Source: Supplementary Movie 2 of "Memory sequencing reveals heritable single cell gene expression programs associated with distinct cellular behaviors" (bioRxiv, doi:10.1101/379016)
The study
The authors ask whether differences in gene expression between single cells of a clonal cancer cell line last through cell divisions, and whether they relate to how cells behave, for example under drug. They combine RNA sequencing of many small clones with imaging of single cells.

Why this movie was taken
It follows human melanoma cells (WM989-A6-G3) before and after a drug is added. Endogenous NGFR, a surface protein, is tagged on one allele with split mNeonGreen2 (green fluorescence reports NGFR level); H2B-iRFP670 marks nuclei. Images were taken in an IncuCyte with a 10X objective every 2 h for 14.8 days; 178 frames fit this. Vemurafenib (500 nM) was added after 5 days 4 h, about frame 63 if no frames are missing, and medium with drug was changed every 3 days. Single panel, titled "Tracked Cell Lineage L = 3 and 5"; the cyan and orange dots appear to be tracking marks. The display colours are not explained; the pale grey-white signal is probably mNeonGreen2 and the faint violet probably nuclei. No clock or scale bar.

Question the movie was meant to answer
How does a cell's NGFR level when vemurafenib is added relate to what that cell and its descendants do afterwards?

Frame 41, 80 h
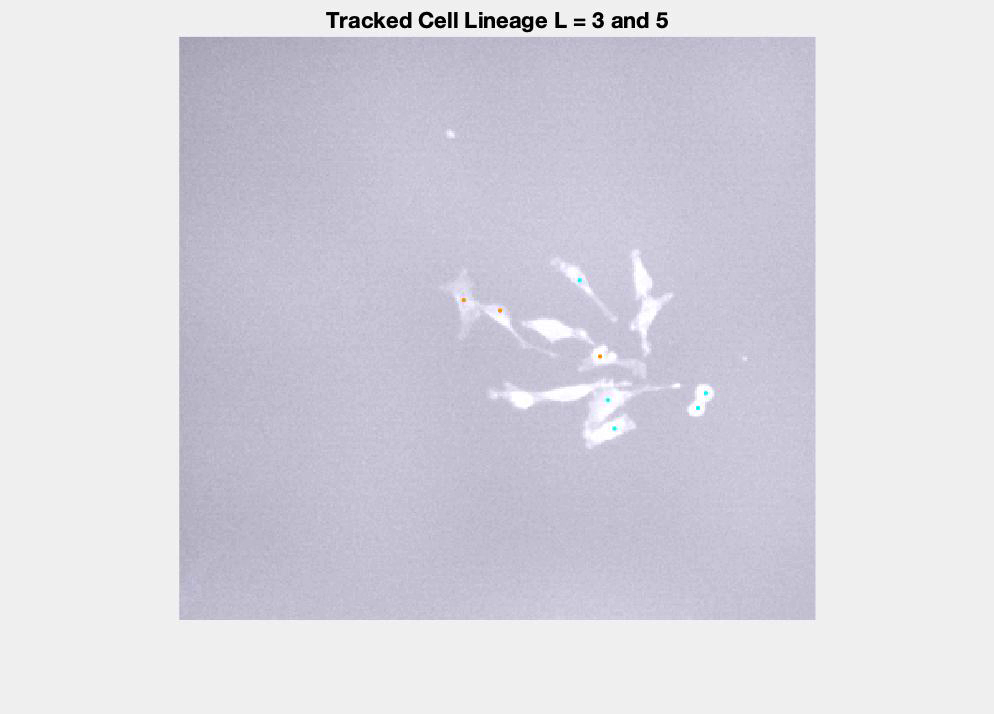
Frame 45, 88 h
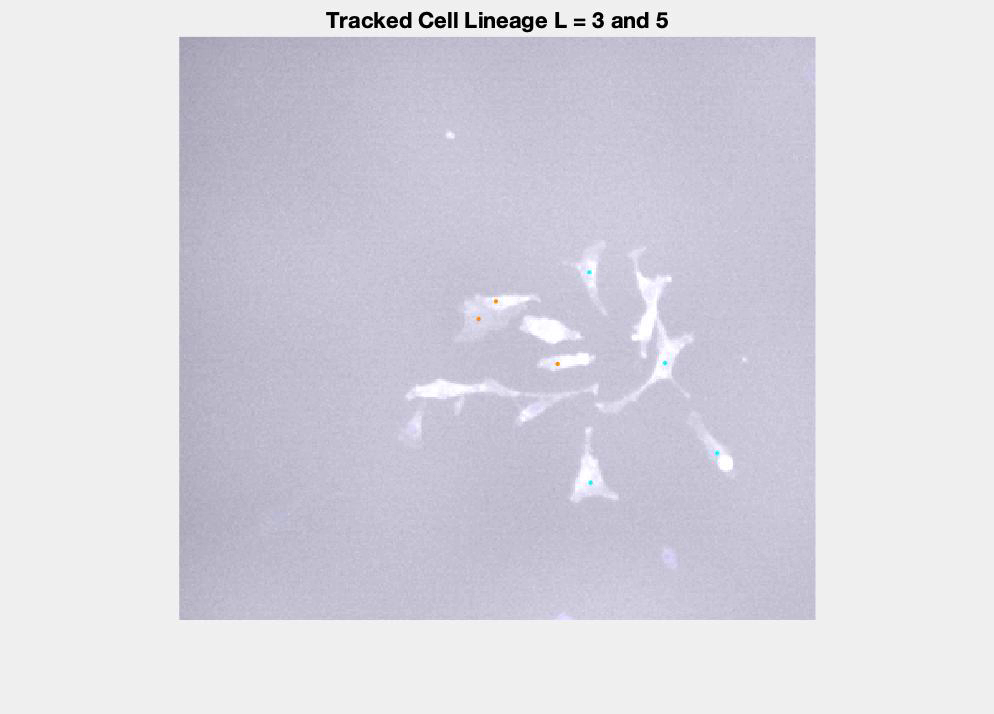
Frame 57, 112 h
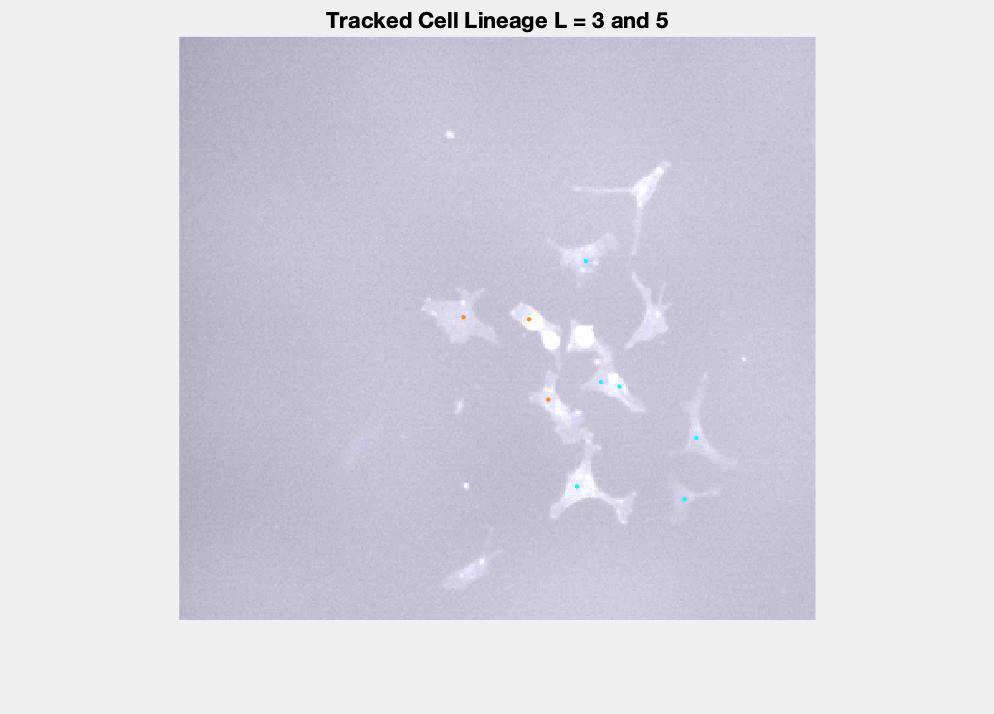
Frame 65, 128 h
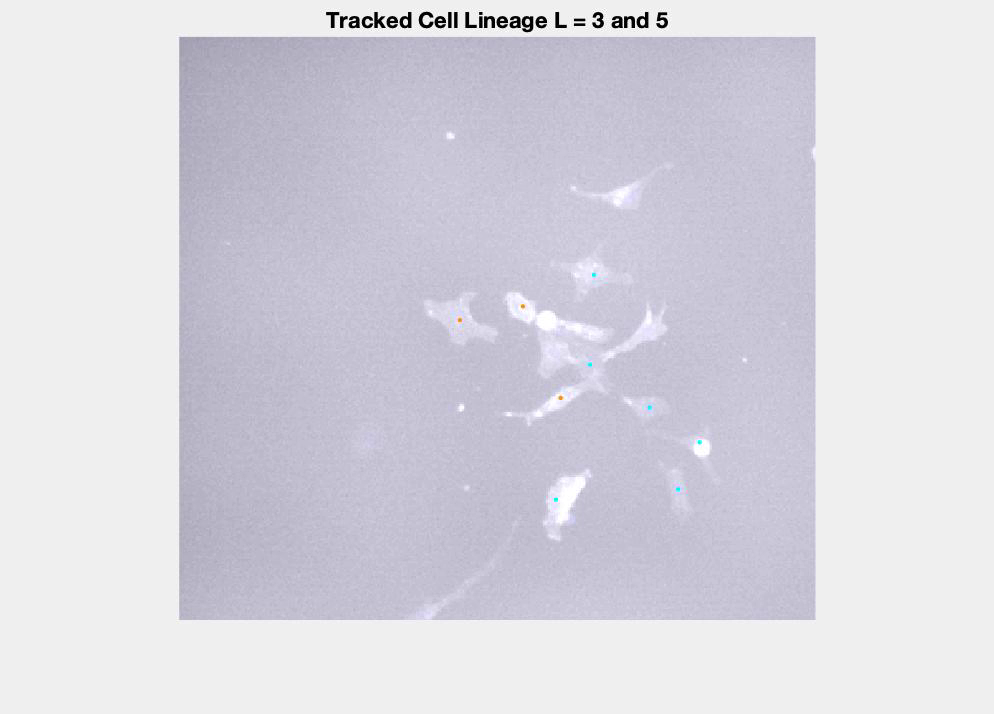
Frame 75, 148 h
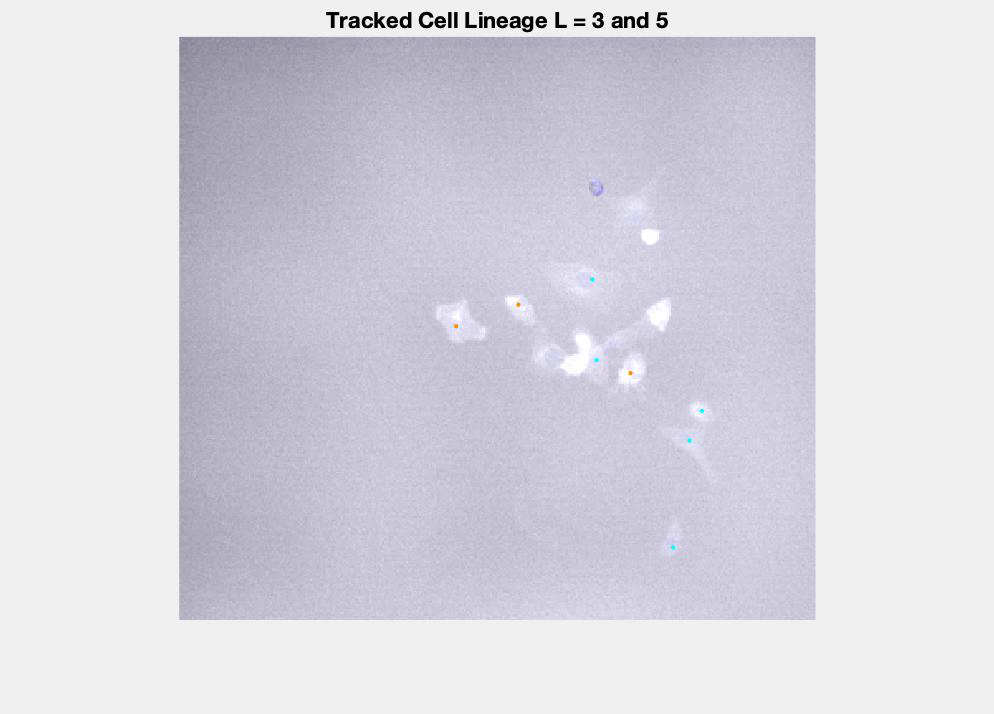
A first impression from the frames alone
Three long-quiet relatives each re-enter division within about 40 h of one another. Frames: no division is seen in this lineage from about 74 h to 280 h. Its outlying cell then divides at 280-282 h, the dim cell probably at 298-304 h and the NGFR-high cell probably by 322 h. Inference: the pause began before drug, so it is not simple vemurafenib arrest. Shared exit after such a long pause could reflect an inherited quiescence depth or timer, a common local cue, or weakening drug effect. Similar timing despite very different NGFR would mean cycling memory and NGFR memory are separable. Three cells and a possible track swap at 104 h limit this.

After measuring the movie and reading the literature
Three related melanoma cells divide again in drug
Three related melanoma cells that seemed not to have divided for over eight days each showed a division-like event within about 40 hours while in drug (two of three clear), but three cells of one family cannot tell an inherited timer from ordinary, scattered escape from the drug.

The deciding test, whether relatives leave arrest closer together than unrelated neighbours across many families, cannot be run here: there is one orange family of three cells and no usable nuclear signal.

What is seen: all three cells show a late division-like event, and two of three are clear. The outlying cell rounds at 280 h and has two marked nuclei at 282 h; the dim cell rounds at 298 h and has two marks by 304 h. The third is first seen contracted at a plate-handling jump at 318 h and has two marks from 322 h, but stays one merged body. A cyan cell rounds brightly for a similar 16 h without dividing.

The long silence is secure in two of three cells, which show no division between 104 and 276 h. The outlying cell merges with two cyan nuclei at 164-176 h while one cell there divides. Thus only the dim cell has both a secure pause and a clear division. The authors' plot also places two division dots near 118-120 h, which the marks do not show.

The NGFR contrast weakens. The bright relative read 40 against 11 at 160-216 h, but at 284-296 h the three read 17, 15 and 21. Separation of cycling memory from NGFR is therefore not supported at exit.

The evidence on cause points both ways. Five cyan divisions in drug, at about 174 to 280 h, show that escape is not confined to this family, and three independent exits fall within 40 h with probability 0.06-0.17 before selection. Yet within 280-322 h only one of three scorable interior cyan cells divides, against three of three orange events; that leans towards a family difference without supporting one (Fisher P = 0.40). Neither of two NGFR-low lineages in Movie 3 shows a sustained late rise.

A pause starting before drug stands for A and B, more so as drug went in near 148 h by Supp. Fig. 5 and the handling jumps. Cyan was quiet too from about 96 to 174 h, so the slowdown was shared; its cause is untested.

Sparse late division in BRAF-inhibited melanoma is known, as are cousin correlations in cycling cells and memory in quiescence exit. The source paper draws the gap in Supp. Fig. 5 without comment; Fig. 2 and Note 1 do not treat it. What remains is a weak lead from one family.

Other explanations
1. Inherited quiescence depth or timer; about 15%. For: 3 of 3 orange against 1 of 3 interior cyan cells in the window; A and B quiet while cyan cells divide. Against: one family; only B has a secure pause and a clear division; P = 0.06-0.17 before selection; exits differ by up to 40 h.

2. Local or medium cue; about 15%. For: C and two cyan neighbours round within 278-282 h; A contracts at the 318 h handling. Against: no handling jump at 280 or 298 h; the two neighbours are cyan sisters born at 230 h, so sister synchrony may explain them; the third interior cyan cell did nothing.

3. The pattern of three is not there, because C's identity changed at 164-176 h or A did not complete division; about 20% as the main account. Separately, about 30% that C's pause is wrong and about 35% that A contracted or became binucleate. For A as contraction: seen at a handling jump, lasts about 16 h against 2-6 h in B and C, and a cyan cell shows a comparable 16 h bright rounding without division. Against: brightening began before handling, two marks persist, and Supp. Fig. 5 dots a division at about 322 h.

4. A pre-drug division at 118-120 h, as two dots in Supp. Fig. 5 suggest; about 10%, not exclusive. Against: three marks before and after and no doubling.

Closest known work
Nearest: PMC7979728 (opened; Nat Commun 2021). BRAF-inhibited melanoma cells go quiet and some re-enter; over the last 7-8 days escapees had a median of two or three mitoses and non-escapees one, with long quiescence between. Same: late re-entry in drug. Differs: other cell lines, dabrafenib, no test of relatives in the passages read; NGFR protein was lower in escapees. What is left as new: only the possibility that relatives share exit time, untested here.

PMC5248573 (opened; Mol Syst Biol 2017): COLO858 in vemurafenib, about half not dividing and half dividing once from day 4 to 8. Differs: no family timing in passages read.

PMC7018508 (opened; eLife 2020): cycle length correlates in cousins and second cousins, in neuroblastoma and stem cells. Differs: no targeted-drug arrest of melanoma.

PMC5567331 (opened; Nat Commun 2017): quiescence exit remembers earlier growth and division. Differs: serum starvation, rat fibroblasts.

PMC13162433, PMC9537441 (listed only, not opened): clone tracking in melanoma under drug.

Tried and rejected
Nuclear channel from the violet tint: no usable nuclei for A, B or C because of colour compression and the dots, so divisions rest on rounding, shape and the authors' marks. Whole-field registration returned zero shift throughout, perhaps locked to a fixed pattern, so frame difference was used. My first account leaned on cyan divisions 'in the same days'; a cell-by-cell check cut this to 1 clear division among 3 interior cells, so I lowered that explanation. A triple count on approximate cyan times (5% within 40 h) goes against common clustering, but mixes generations and used dots I could not confirm. The A/B ambiguity near 98-104 h does not affect the family's pause, but it does make A and B's earlier NGFR histories uncertain.

